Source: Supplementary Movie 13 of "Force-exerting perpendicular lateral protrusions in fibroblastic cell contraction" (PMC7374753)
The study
The authors examine how fibroblastic cells interact with surrounding fibers, mostly on suspended nanofiber networks of controlled geometry, and also in extracellular matrix produced by cultured cells.

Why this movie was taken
It moves from engineered fibers to a cell-derived matrix (CDM). A naive fibroblastic cell was cultured within a CDM made by pancreatic cancer-associated fibroblasts (CAFs); the authors describe such matrices as anisotropic (aligned). It is a single, zoomed live view in grey and green. What the green reports, the microscope mode and the exact fibroblast line are not stated. The stated timing is 6 h at one frame per 15 min, but the file holds more distinct frames than that implies, so the time per file frame is uncertain. No clock or scale bar is visible in the first and last frames. Arrows in the movie, if present, were added by the authors.

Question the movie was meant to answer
How do the shape and edges of a naive fibroblast behave over time inside a CAF-derived matrix?

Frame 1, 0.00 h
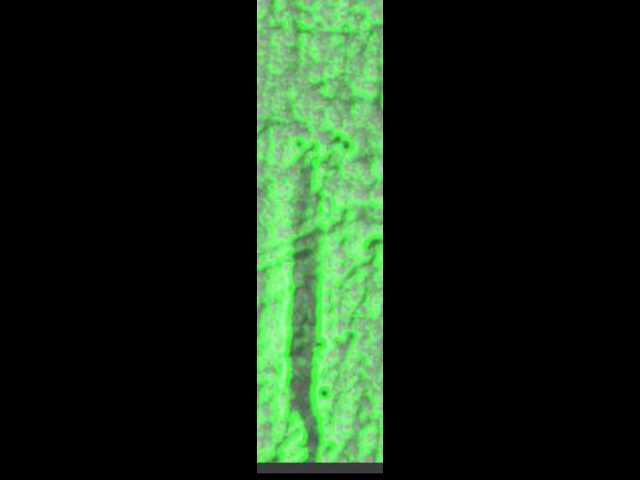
A naive fibroblast is stretched into a long, narrow spindle within a matrix laid down by pancreatic cancer-associated fibroblasts. In other work, such matrices are rich in fibronectin and collagen, bundled in parallel by the cells that pulled on them. A fibroblast reads this texture through integrins: adhesions mature along fibers, actomyosin stress fibers align with them, and protrusion is favoured at the two ends while contractile cortex keeps the flanks quiet. The open question is whether the flanks really stay quiet, or whether the cell also probes sideways and engages neighbouring fibers, whose tension could reshape it.

At the start the cell is strongly polarized, with nearly parallel sides that taper to a thin process at one end and fade into the matrix at the other, so I cannot tell which end leads. Its long axis probably follows the local fiber direction, although the surrounding texture is only partly aligned and some oblique strands meet or cross the cell body. The flanks are mostly smooth, but one short, dark spike juts from one side, possibly a lateral filopodium-like protrusion or just a matrix fiber touching the edge. The bright rim along both flanks may be an optical halo, so I would not read it as protein enrichment.

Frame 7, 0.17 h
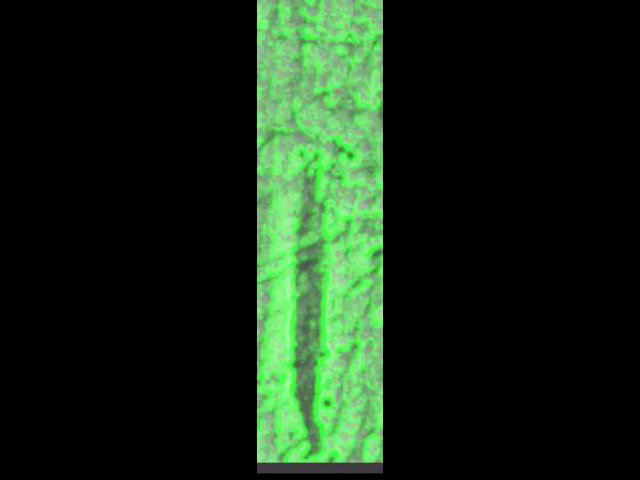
The fibroblast keeps its spindle shape over this short interval. Cell, nearby matrix strands and debris shift together, so most of the apparent movement is field drift, or possibly matrix displacement, not migration.

The clearest change is at the narrow end. Its process ran out of view before; now it appears to end just inside the field, beside a curved strand, and the adjoining matrix looks rearranged. This could be a small retraction, in which actomyosin tension shortens a weakly held tip, but a shift in focus could also hide a thin process. The opposite end stands out more sharply from the matrix, without clear advance.

The small lateral spike persists and keeps its place relative to nearby matrix. That fits either an anchored protrusion or a fiber touching the membrane, so it does not settle the earlier question. The oblique strands still cross the body without visibly bending the flanks, giving no sign yet that lateral contacts are reshaping the cell.

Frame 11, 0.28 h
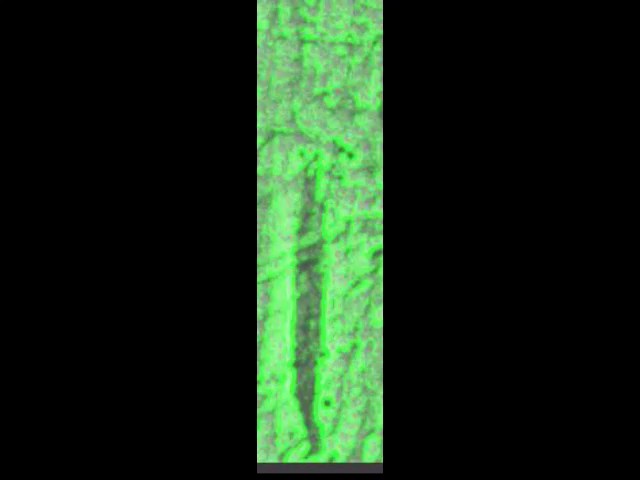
The fibroblast shows no visible change over this interval: its flanks, both ends, the small lateral spike and the neighbouring matrix strands all keep their outlines and positions. The narrow end has neither regrown past the curved strand nor shortened further, so the possible retraction noted earlier is neither strengthened nor weakened.

I would not read this as proof of a quiet cell. Living fibroblast edges usually flicker within minutes as actin assembles and disassembles, and here even the fine matrix texture is unchanged, so the file is probably repeating a single recorded time point. If so, the jump seen in the previous interval may span one full sampling step, and its true speed is uncertain. The persistence of the spike here therefore adds no evidence that it is anchored, and whether the flanks probe sideways remains open.

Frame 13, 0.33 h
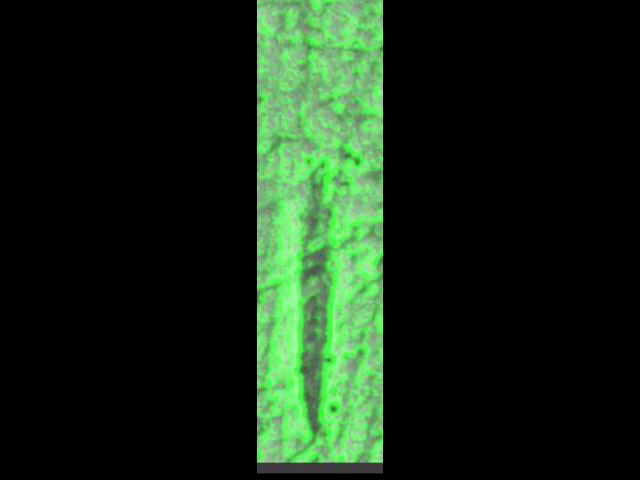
The fibroblast is now drawing in its narrow end. Once the shared drift of cell and matrix is discounted, the tapered body has pulled back from the curved strand while the opposite end shows no clear advance, so the cell has shortened slightly rather than moved along. This strengthens the earlier hint of retraction. Actomyosin tension probably overcame the weaker adhesions there. A thin line still runs obliquely from the new tip, either a retraction fiber left at remaining adhesions or a matrix strand previously hidden beside the process.

The lateral spike now stands out as a short stalk with a dark tip. Its tip has kept its place relative to the nearby matrix, while the flank beside it seems to have receded slightly, so the stalk was probably exposed rather than extended. That favours a fixed attachment, but membrane and matrix fiber still look alike here. The flank shows no broad outward bulge at this site, so lateral contact is not yet reshaping the cell.

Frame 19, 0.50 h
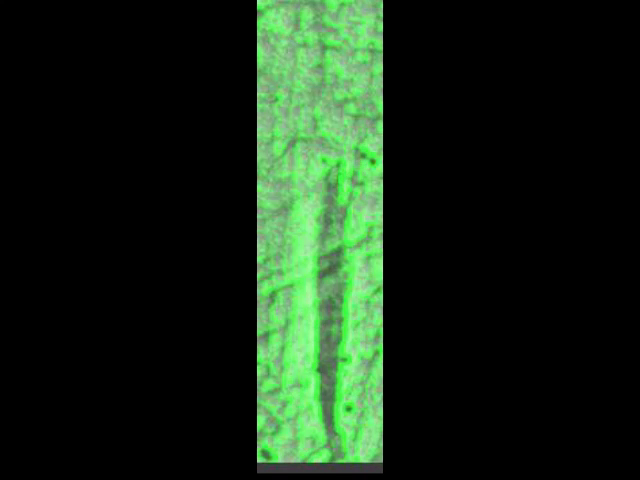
The fibroblast is extending its narrow end again, reversing the shortening seen earlier. Relative to nearby matrix landmarks, which drifted with the cell, the process now runs past its former tip to the edge of view as a broader, blunter column, while the opposite end holds its place. Actin-driven protrusion along the cell's axis could do this, probably helped by adhesions to aligned fibers, but a process returning to focus would look similar. My earlier account of adhesions giving way therefore weakens: the end may simply fluctuate, and its full length is again hidden. The oblique line there stays largely in place as the process passes it, favouring a matrix strand over a retraction fiber.

The lateral spike persists as a slightly longer stalk. Its tip moves with the matrix while the adjacent flank sits slightly inward, again suggesting exposure of an attached stalk rather than outgrowth. The body narrows slightly here, with no broad lateral protrusion. The change appears in one sampled step, so its speed is unresolved.

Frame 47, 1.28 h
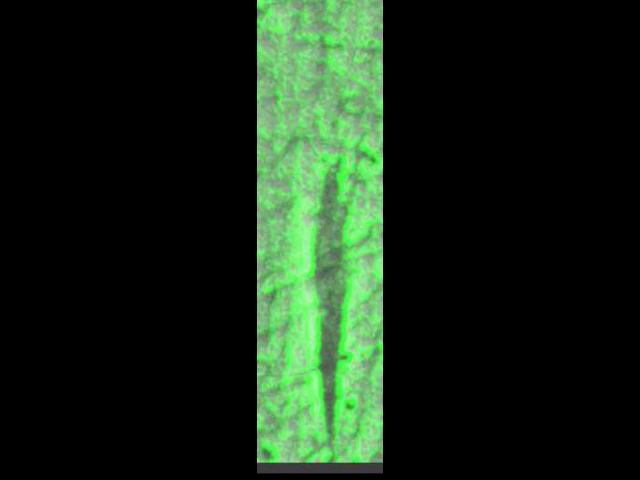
The fibroblast is redistributing its width: its narrow end thins to a fine taper while its middle broadens slightly into an elongated diamond. The blunt column I described as renewed extension did not last; it had slimmed by the next distinct time point, though the thin process still reaches the edge of view. The opposite end holds its place and stands out more clearly, so this looks like reshaping without net migration. Cortical contraction, or cytoplasm moving toward the middle, could thin the process while its adhesions hold.

The flank now forms a blunt angle where the oblique strand meets it, the first hint that a lateral contact shapes the edge. Tension between adhesion and cortex would produce this, but the bulge is small.

Opposite the old spike, which persists, the flank begins to draw in and uncovers a fine line running sideways from a small corner already present there. With drift discounted, the outer part of this line lay in the matrix in the same place at 0.33 h, and the corner has not moved. The line is therefore probably a matrix strand that the cell is attached to and partly covered, being exposed as the edge recedes. A filopodium lying along that strand is still possible, but no outgrowing tip was seen.

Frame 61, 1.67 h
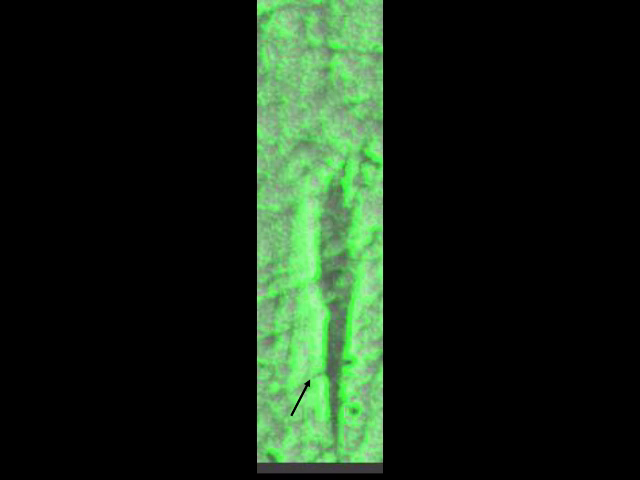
The fibroblast keeps its lateral link while its flank becomes more sharply contoured. The fine line opposite the old spike fades, then returns, and by the end meets the cell through a thicker, flared base, with the edge beside it curving inward. Such a concave arc fits cortical contractility pulling the edge inward while an attachment holds one point. The authors' arrow marks this site, and their legend calls the arrowed structures lateral protrusions coming out of the cell body. Here, though, the line keeps the same course through the matrix while the flank retreats beside it, and no tip advances. The part that looks most like cell is the flared base; the rest is more easily read as a matrix strand to which that base is anchored.

Near the oblique strand, the flank now steps inward toward the narrower half, strengthening the hint that side contacts shape the edge. The middle becomes mottled, probably from cell thickness or organelles, though focus could contribute. The old spike persists, and with drift discounted neither end clearly advances: the cell is reshaping locally, not migrating.

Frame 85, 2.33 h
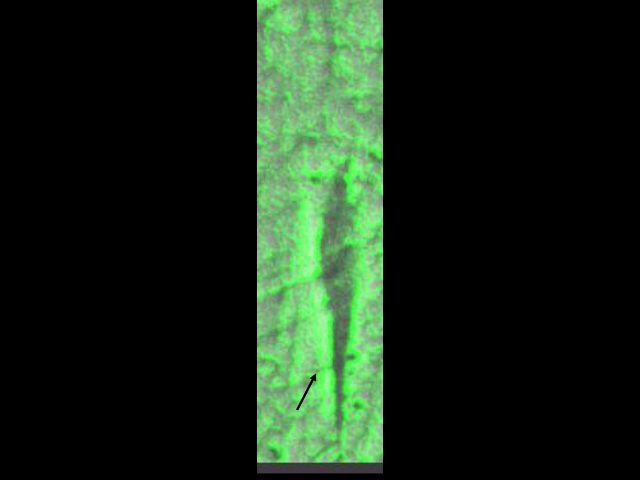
The fibroblast is narrowing its thin half while the two side contacts on the flank facing the authors' arrow stay in place, so its outline is increasingly set by tension between fixed points. The process thins toward a thread that still reaches the edge of view. The stepped flank gives way to a smoother taper from a broad middle with a clear corner. A now distinct oblique strand meets that corner, which stays attached as the flank below slopes inward. This fits cortical contraction pulling the edge in between adhesions, though sharper focus could exaggerate the strand.

The marked lateral line persists, but its flared base slims, so that thickening was temporary. Midway, the line visibly runs on into a darker matrix strand, and its course has not shifted since it was first exposed, so a fixed matrix strand is now likelier than a free filopodium. The old spike also persists.

Beside the broader end, a dark clump appears in the last step, about half a body width out from the flank. Just before, a forked dark structure joined this end to the transverse strand beyond it. Both may belong to one short-lived lateral protrusion, but no outgrowth linking them was caught, and loose material is possible. With drift discounted, the cell reshapes without clear net migration.

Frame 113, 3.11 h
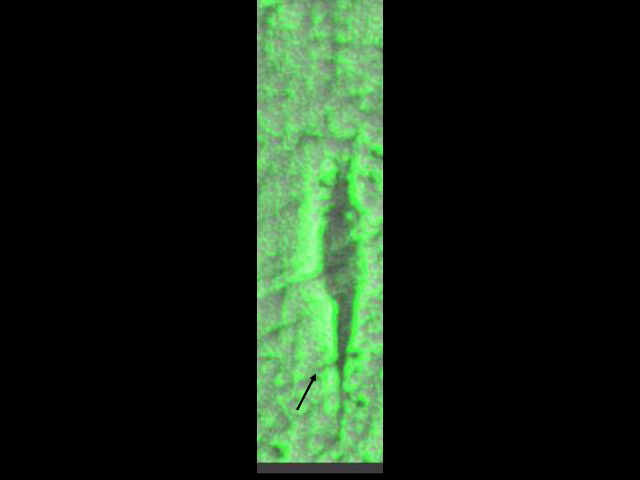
The fibroblast is thinning the narrow half of its body while a small dark clump lingers beside its broader end. The clump was not there before the last step of the previous interval, so it is not a stretch of old matrix being hauled in. It keeps nearly the same distance from the flank for three sampled steps, sliding only slightly rearward, and then in one step comes nearer by about a fifth of the body width, drawn out into a curved stalk that bridges the gap. The authors' second arrow marks it for a time, and their legend calls such structures lateral protrusions. A short-lived protrusion folding back onto the cell would do this, and a faint tail from clump to flank fits that reading. Loose material caught at the edge would look similar, and no tip was seen growing out.

The opposite flank beside this end curves inward to a new shoulder, suggesting tension between held points. Below the oblique strand, the smooth taper gives way to a sharper inward step, and the dark process shortens; a faint thread reappears beyond it at the end. Most of the thinning comes from the flank facing the lateral line, which moves in while the opposite flank moves little. The original arrowed line and the old spike now flank the place where the body thins to that thread. They may help anchor it, while the cell reshapes without clear net migration.

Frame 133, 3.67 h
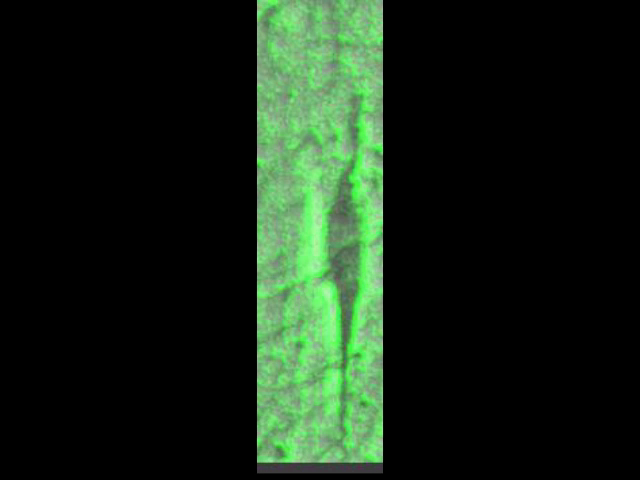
The fibroblast is sending a new process out from its broader end, the first clear advance there. It passes the transverse strand that had bordered this end, appears mostly in one sampled step, then darkens and lengthens a little. Actin-driven protrusion guided by an aligned fiber is likely, though a thin process coming into focus could exaggerate its speed. The opposite thread still reaches the edge of view, so the cell elongates without yet translocating.

The body narrows as it elongates, and the stepped flank relaxes into a smooth taper below the oblique strand. That strand still meets the corner and seems to continue across the body and beyond the other flank, favouring a matrix fiber crossing the cell over a side protrusion.

The clump beside the flank is gone by the next time point, leaving a smooth edge, which is what a protrusion withdrawn into the cell would leave; drifting material cannot be excluded. The previously arrowed line and old spike persist in place.

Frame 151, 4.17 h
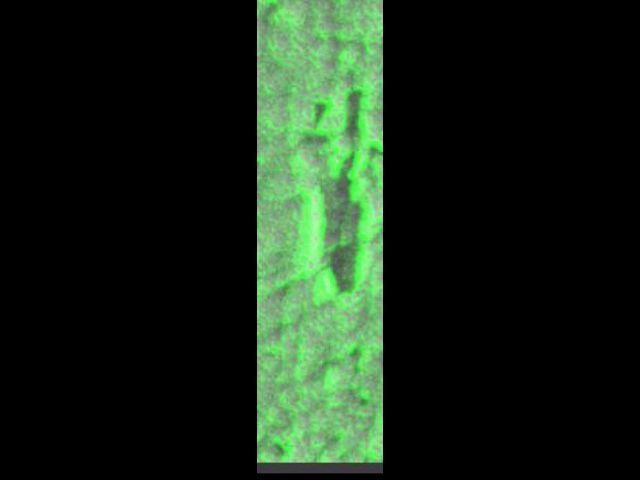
The fibroblast is releasing its thin end and hauling it in, turning reshaping into directed movement. The thread leaves the edge of view, shortens over successive sampled steps and ends as a blunt stub just beyond the oblique strand, while nearby matrix landmarks stay put. Adhesions at this rear probably failed under actomyosin tension, making the broader end the front. There, the new process holds its tip but thickens and darkens, as if cytoplasm were moving into it, and the body becomes wider and more ragged. A dark wedge also appears beside this process and shifts forward; it may be a second protrusion, but I see no clear connection to the cell.

The old spike and the previously arrowed line remain in the matrix after the rear passes, the line along the same course it held beside the flank. Both are therefore most likely matrix, or material left on it, rather than living protrusions. That does not exclude them as anchor points: a cell can grip a fixed strand and then let go. The newly arrowed oblique strand still meets the flank corner, possibly holding the cell there, though its apparent course across the body fades.

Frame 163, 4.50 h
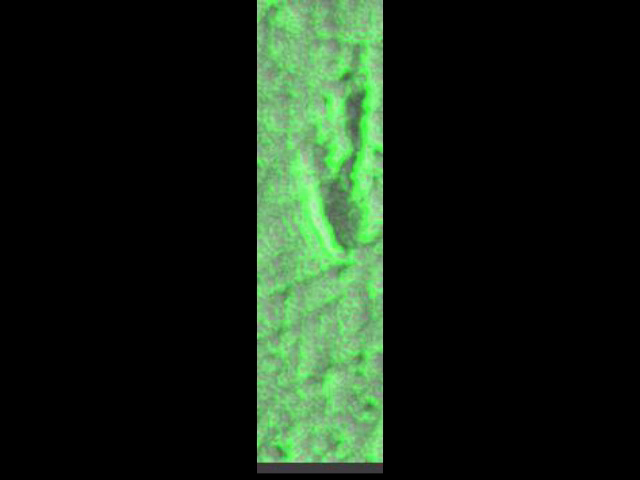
The fibroblast is completing its side release: it pulls its blunt stub up from beyond the oblique strand in one sampled step, then draws in a little more while the surrounding matrix stays put. The rear first rounds, then tapers to a point just short of the strand, and the corner that had met the strand is lost. Actomyosin contraction probably broke or dissolved that lateral adhesion after briefly stretching it, since a thin link to the corner is visible midway.

With the cell gone from over it, the strand shows as one line continuing to the far side, so it is most likely a matrix fiber crossing beneath or against the cell. Its course beside the cell matches its course before release to within about a tenth of the body width. Any load the cell put on it was too small to bend it visibly, or the fiber is stiff or well tied into the matrix.

At the front, a faint extension reaches beyond the former tip while the shaft behind it thins, then thickens again, consistent with protrusion followed by cytoplasmic refilling. As the rear retracts, the dark wedge shrinks to a patch with a fine spike ahead of it; by the last step this has faded into a grey zone beside the cell's flank. That favours a second protrusion being withdrawn over loose material, though no firm link was resolved.

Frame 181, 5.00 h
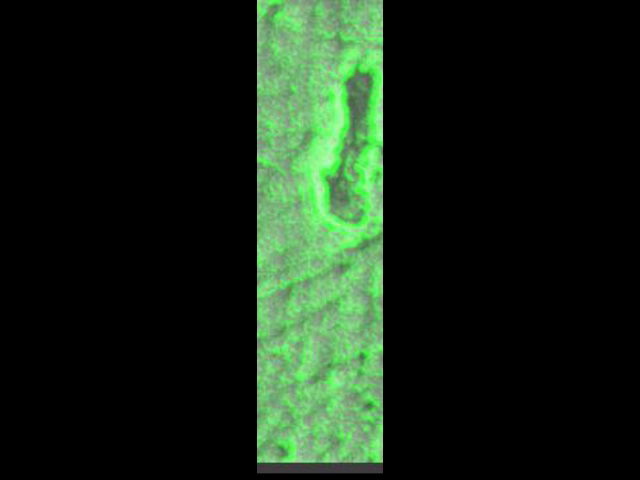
The fibroblast is letting go of its last visible rear attachment and compacting into a shorter, thicker cell. A fine tether still joined the tapered rear to the oblique strand until the final sampled step. It then disappears, and the rear rounds up with a clear gap behind it. So release happened in two stages: the side corner went first, and the tip held on longer. The strand runs in a continuous line past the site and does not visibly spring back when the tether goes, so the last attachment probably failed at the cell's own adhesion rather than by tearing matrix.

At the front, the fine extension withdraws or fades early, while the shaft behind it broadens into a blunt end that advances slightly, then holds. Cytoplasm probably flows forward under cortical contraction. A narrower waist gives the cell a dumbbell outline, with a sharp shoulder that softens once the tether is lost, suggesting that rear tension helped hold it. The stronger halo suggests greater cell thickness.

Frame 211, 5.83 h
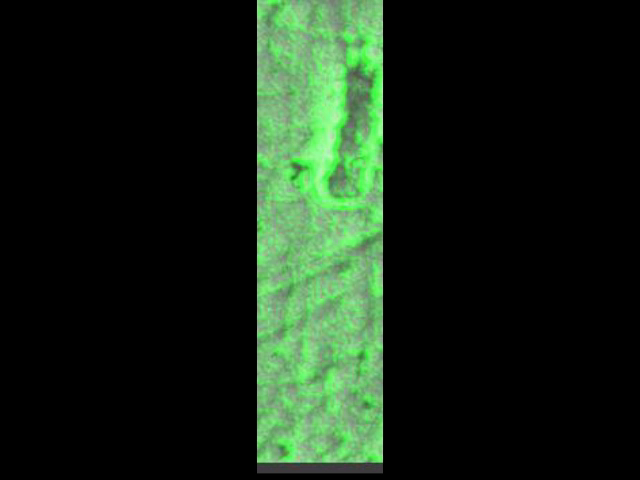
The fibroblast is moving its body forward from the rear: the blunt rear keeps creeping away from the oblique strand over successive sampled steps, covering nearly a body width, while the main front edge advances only slightly and then holds. The cell therefore shortens. With the tether gone, actomyosin contraction probably draws the rear in against adhesions still holding at the front. The strand stays in place, as it did while the cell held it, so it gives no measure of the earlier load.

The rear flattens into a broad, thin-rimmed edge, and the sharp shoulder smooths away, turning the dumbbell into a column. This supports rear tension having helped maintain that shoulder.

At the front, a fine spike appears at one corner midway, in line with a faint matrix strand, then breaks into irregular dark patches. It may be fiber-guided probing, but no broad process follows.

A dark, branched structure appears beside the flank only in the last sampled step. Without a visible link to the cell, it could be loose material or a protrusion; I would not count it as lateral outgrowth.

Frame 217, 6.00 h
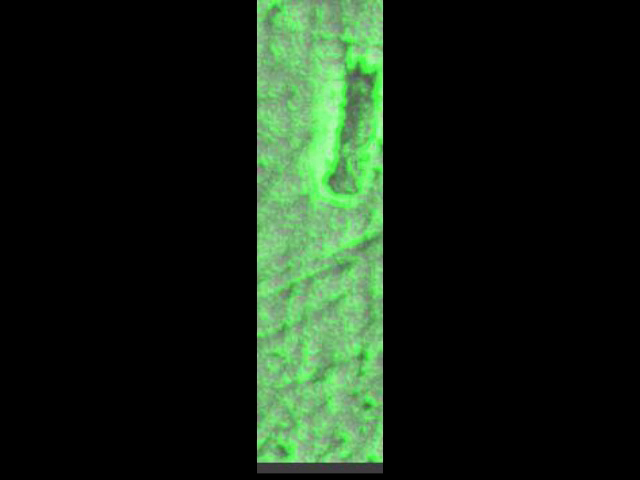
The fibroblast ends the movie still edging away from the oblique strand: its blunt rear moves forward slightly in this step while nearby matrix stays put. The rear now flares like a foot from a narrower stalk, with a distinct corner on each side. Cortical contraction probably draws the edge in while adhesions near those corners resist, although a thin, spread rear margin would look similar.

The front does not clearly advance. Its edge becomes jagged, with short points replacing the irregular patches ahead of it; these may be small actin-based protrusions or remnants of uneven retraction.

The dark branched structure beside the flank vanishes completely, leaving no broad process. It was therefore transient, and loose material is more likely than stable lateral outgrowth. Overall, the clearest sideways interaction remains the strand contact that shaped the flank until rear release, whereas net movement followed the cell's long axis.

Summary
A fibroblast in aligned matrix balances axial protrusion, actomyosin contraction and adhesion; here, side contacts also appear to help set its outline. Times are nominal: the file holds 37 distinct images, so steps are 10 min if it spans 6 h, or the movie lasts 9 h at the stated 15 min. From 0 to 0.5 h the cell was a long spindle whose narrow end fluctuated in length, while the shared shift of cell and matrix was drift. Up to about 3.2 h the narrow half then lost more than half its width beside the first arrowed line, mostly because the flank facing that line drew in while the other flank barely moved. The flank formed a corner where an oblique strand met it. From about 3.3 h the broader end sent out a new process, making it the front. The rear thread left the edge of view by about 3.8 h and was hauled in; by 4.50 h the rear had tapered to a point near the strand. A last tether disappeared by 5.00 h, the rear rounded up, and the cell compacted into a column. Through 6.00 h the rear crept forward while the front largely held. Contraction probably drove this, but neither myosin nor adhesions were imaged.

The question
The movie answers this partly. The cell's overall shape is clear: a spindle (0.00 h) becomes an asymmetric diamond with a thread (2.33 h), a tapered, narrow-waisted cell (4.50 h) and then a short column with a flared rear (6.00 h). Its edges are not uniformly quiet. They form corners and inward slopes at side contacts, and smooth after release. The authors' legend calls the arrowed structures lateral protrusions. Three sites are arrowed. The first, a fine line, lay partly in view at 0.33 h, kept its course as the flank retreated, and stayed after the cell had gone; it is best read as a matrix strand gripped by the cell, perhaps with a small membrane base. The third, the oblique strand, also stayed in place after the cell left. The second, a clump beside the broader end, came and went, and is the best candidate for a true lateral protrusion. I saw no tip grow outward at any of them. Membrane and matrix fibers look alike, and one cell cannot establish typical behaviour.

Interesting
1. The flank drew in between fixed side contacts, yet the oblique strand did not measurably shift on release (4.33–5.00 h), within about a tenth of the body width. The contacts may pin the edge without bending the fiber. Moderate confidence: brief recoil between samples that relaxed back would be missed. Label fibronectin and membrane, cut the contact with a laser and measure recoil at intervals of seconds.

2. The new front process appeared (about 3.3 h) before the rear thread left the edge of view (about 3.8 h). Front traction may help trigger rear detachment. The order is fairly secure, though the thread had faded and reappeared earlier; causation is weak. Ablate the front process, or inhibit contraction locally, and see whether release is delayed; repeat across many cells.

3. Dark bodies appeared and vanished beside the leading half: a clump (2.33–3.0 h), a wedge (about 3.8–4.3 h) and a branched patch (5.83 h). The clump ended as a curved stalk on the flank, as a lateral protrusion folding back would; the others could be protrusions or loose material. Low confidence. Two-colour imaging of membrane and labelled matrix, at intervals of seconds, would separate these.

